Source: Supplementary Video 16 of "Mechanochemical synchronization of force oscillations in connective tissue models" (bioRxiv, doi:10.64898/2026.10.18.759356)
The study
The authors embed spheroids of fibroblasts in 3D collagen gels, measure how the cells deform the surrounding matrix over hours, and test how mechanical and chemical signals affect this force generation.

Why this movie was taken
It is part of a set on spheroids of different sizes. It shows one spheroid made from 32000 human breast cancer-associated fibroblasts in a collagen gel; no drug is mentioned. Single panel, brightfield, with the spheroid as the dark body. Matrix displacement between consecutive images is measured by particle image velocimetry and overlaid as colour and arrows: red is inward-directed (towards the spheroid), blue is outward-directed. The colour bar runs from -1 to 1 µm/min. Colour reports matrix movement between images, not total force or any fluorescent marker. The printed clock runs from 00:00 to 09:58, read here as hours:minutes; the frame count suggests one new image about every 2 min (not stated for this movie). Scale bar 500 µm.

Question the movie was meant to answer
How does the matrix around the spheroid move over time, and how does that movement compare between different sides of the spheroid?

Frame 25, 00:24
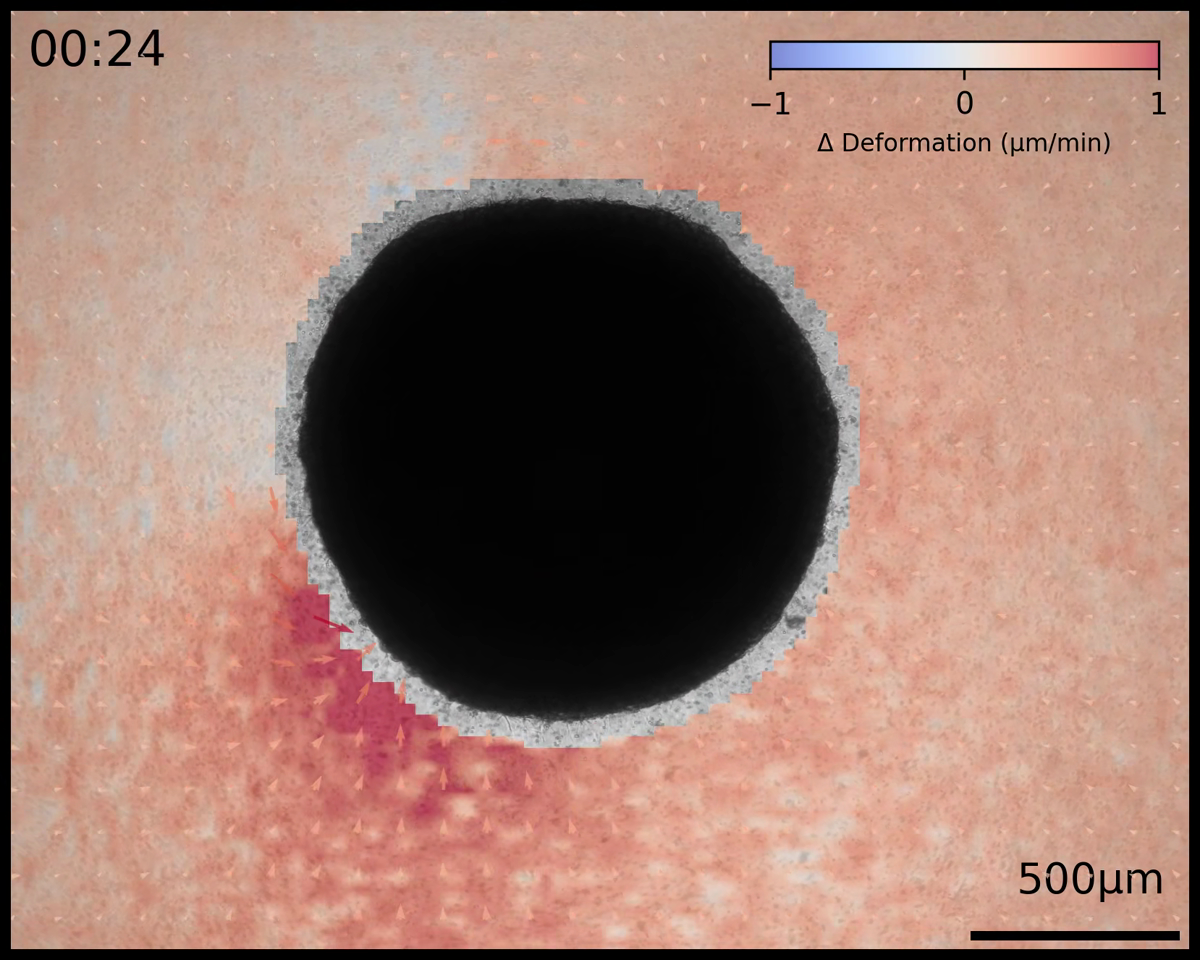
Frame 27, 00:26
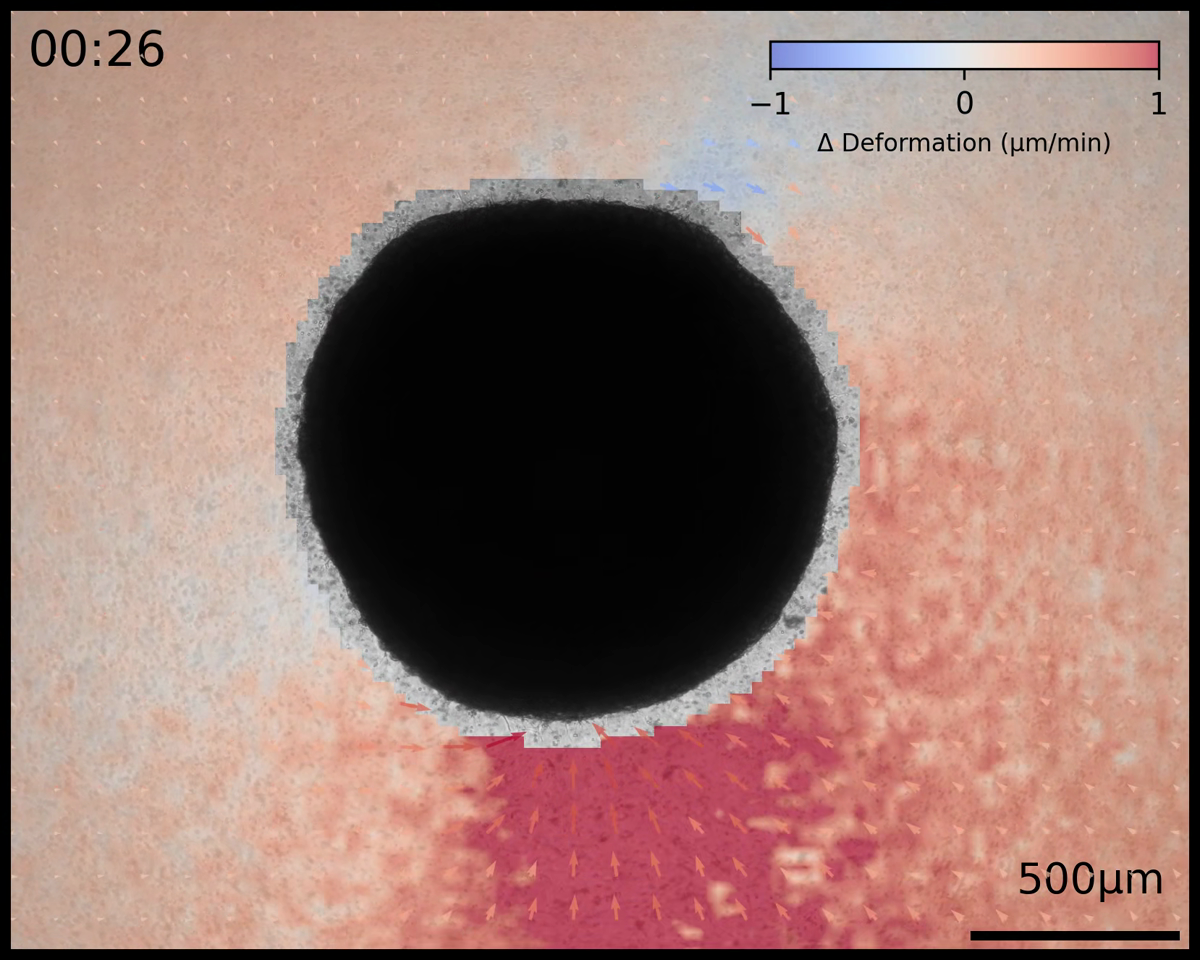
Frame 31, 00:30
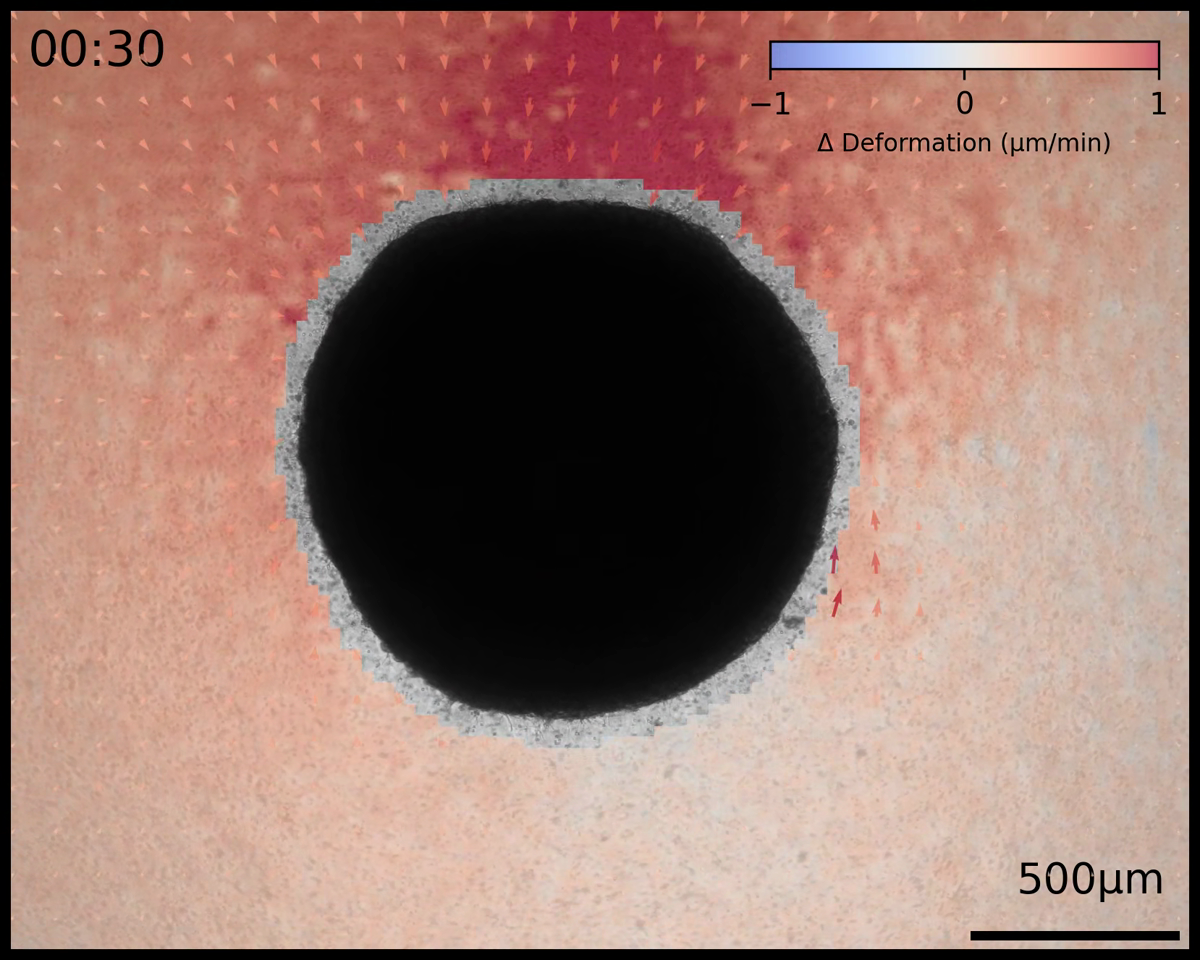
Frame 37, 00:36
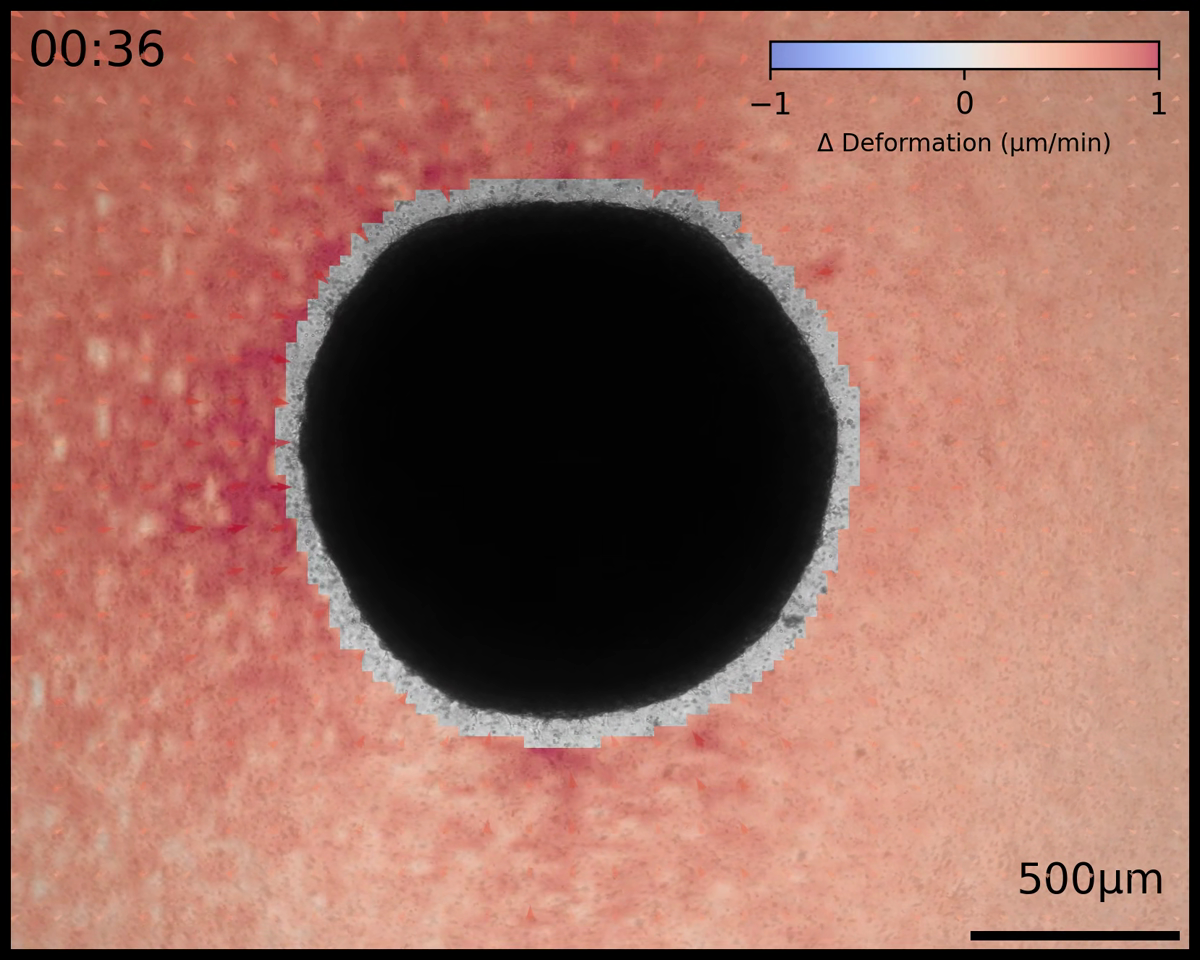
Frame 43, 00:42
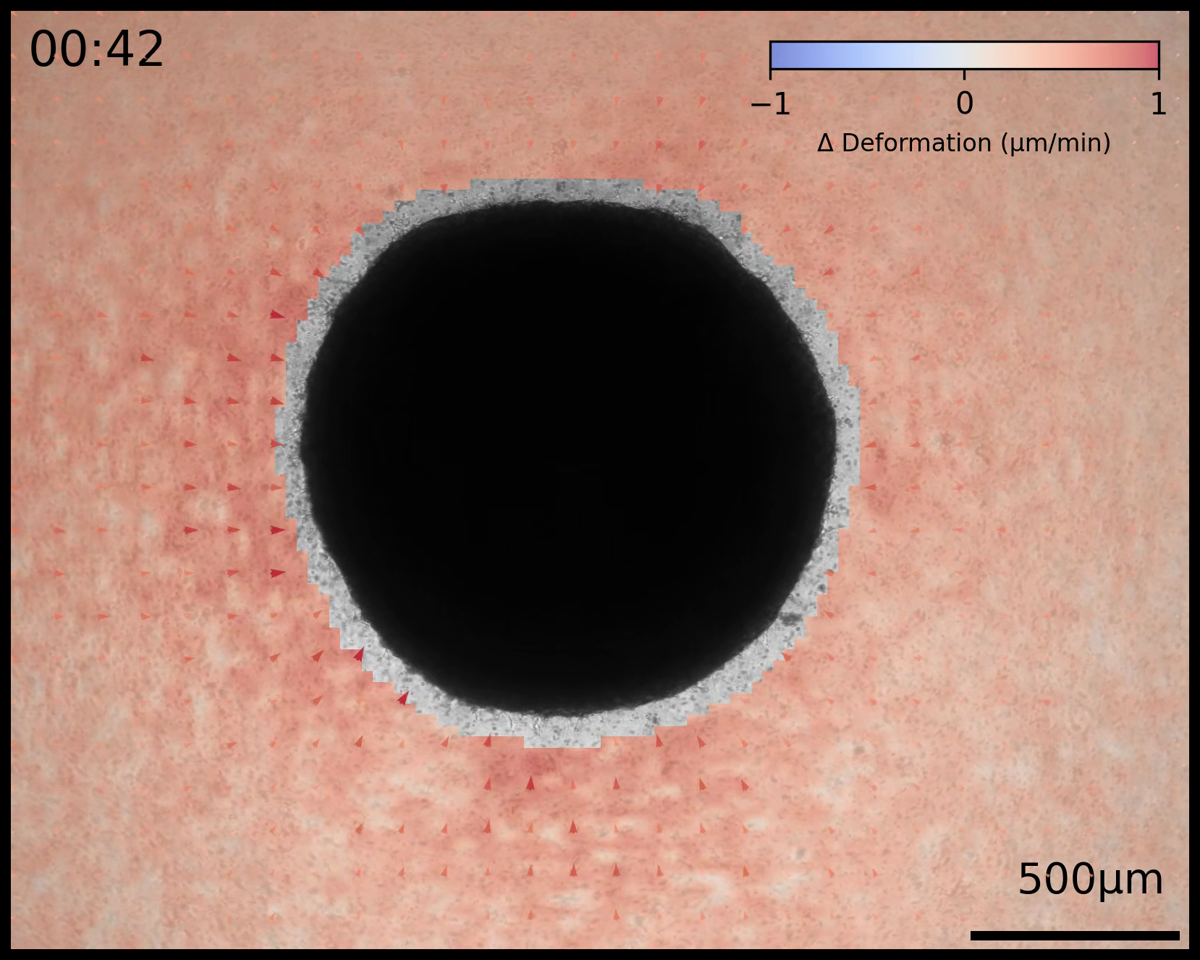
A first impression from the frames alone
The pulse rhythm speeds up from about 40 to about 11 minutes and then stays near that interval. Seen (from the starts logged in the notes): intervals of about 40 min in the first two hours, irregular 20-38 min next, 17-20 min near 04:00-04:38, and about 11 min from 06:04. Over the same time average inflow falls. Inference: either increasing matrix strain and stiffness makes the cells more excitable, or time in gel, serum or cell coupling does so. The plateau suggests a minimum recovery time. Calcium oscillations of cultured myofibroblasts become more frequent on stiffer substrates (PMC3653915), but this movie cannot separate strain from time.

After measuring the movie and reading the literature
Contraction pulses quicken for hours, then hold steady
A ball of fibroblasts pulling on collagen pulses about every 35 minutes at first and about every 11 minutes between six and ten hours; the paper already plots this speeding-up and levelling-off, and the filmed ball appears to be its 64000-cell spheroid rather than the 32000-cell one named in the caption.

No movie here separates matrix strain from time in the gel, so the cause stays untested. The observation itself holds.

Fibroblast spheroids pull collagen inward and let it recoil in pulses. In an angular map of the overlay colour, 34 intervals in this one spheroid run 34, 42, 20, 39, 26, 20, 17, 17, 15, 14, 15, 15, 15, 13 min and then stay at 11.05 +/- 0.92 min for 21 intervals. The fall is uneven early on, where only a few intervals exist, and has a 15-min stage before six hours that the reader skipped. Sectors counted separately agree. Frames are one minute apart with no repeats, and synthetic rhythms down to 6 min are recovered.

Shortening is present in 3 of 3 colour-mapped spheroids, one per size: first to last five intervals, 41 to 21 (16000 cells), 37 to 13 (32000) and 32 to 11 min (64000, this movie). Optical flow on brightfield agrees, correlating about 0.8 with the colour signal. A lasting steady interval is less general: 4000 cells stay irregular, 32000 loses its clear rhythm after about 10 h, 64000 drifts back to about 14 min before 12, and 16000 stops near 18 h.

The caption says 32000 cells, but the map matches the 64000 panel of SI Video 17 at 0.997, against 0.13 for the 32000 panel. The radius, about 622 um, fits 635 um rather than 492 um. It should be read as the 64000-cell spheroid.

The paper already reports the finding. Fig 1d shows intervals falling over 9 h and then nearly constant in two cell types. Fig 7a and Extended Data Fig 18 show the kymograph of what appears to be this spheroid, and Extended Data Fig 19 shows larger spheroids pulsing faster.

Stiffness as sole driver is weakened, not excluded: denser collagen gives slightly longer intervals, and small spheroids with high pressure pulse slowest. I prefer, as inference at about 50%, a gradual build-up of adhesions, protrusions and coupling, ending at a recovery limit. The recovery part is weak: after 6 h, larger pulses following longer pauses reach significance in 1 of 3 spheroids. The cited stiffness paper, PMC3653915, opened, concerns 65-139 s calcium cycles in single cells, which slow in the densest gel, so it is an analogy only. What remains new is the single-spheroid series and the caption mismatch.

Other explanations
1. Matrix strain or stiffening alone sets the rate (about 20%). For: strain-stiffening gels are needed for strong pulses in the paper, which proposes progressive local stiffening; PMC3653915 links stiffness to calcium frequency. Against: raising collagen concentration (14 to 84 to 200 Pa) lengthens the interval slightly in CAFs (n=1, 3, 3) and more in HSCs; in SI Video 15 small spheroids show the largest contractile pressure at matched times (viewed, not measured) yet pulse slowest (Fig 7h); at a similar cumulative displacement index per radius (about 170) the interval is 21, 16 and 12 min in 16000, 32000, 64000 cells (crude saturating index). These compare spheroids or gels, so stiffening within one spheroid is not excluded.
2. Waves from several sites, or a circulating wave, counted as extra pulses (about 15%). For: the paper raises multiple sites for large spheroids, and the starting side shifts near 534-543 min. Against: after 4 h the whole rim follows each pulse within about 2-6 min (one case 8 min; search window limited to 6 min either side), and sectors counted separately give 11 min with SD 0.2.
3. Temperature or medium settling after mounting (about 10%). Not testable here.
4. Measuring artefact (under 5%). Against: no repeated frames, synthetic test, brightfield optical flow correlates 0.78-0.81 with the colour index, and the same analysis levels at 21 min in another spheroid.

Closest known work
Nearest, opened: PMC13738475, the source preprint (read by DOI): same finding in the same system, averaged over many spheroids. Left as new: only the interval-by-interval series for one spheroid and the caption mismatch. PMC3653915 (opened): single rat myofibroblast calcium oscillations quicken with stiffness, 84, 75, 65 s on 5, 15, 50 kPa and 100, 93, 86 s in 1.0-2.0 mg/ml collagen, but slow to 132 s at 2.5 mg/ml; single cells, static stiffness, periods of about 1-2 min, no acceleration over hours. PMC12395394 (abstract only): theory of excitable tissue pulses from stretch feedback. PMC7710677 (abstract only): subcellular contraction pulses tuned by GEF-H1.

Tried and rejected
Repeated frames, detector floor and threshold dependence were tested and rejected for the trend. One common cumulative displacement as trigger did not line up across sizes (crude). SI Video 4 (arrows only) gave an unusable trace. The first script failed on a missing module. Five searches found no earlier report of hours-long acceleration in fibroblast aggregates besides the source; a limited search of open papers.

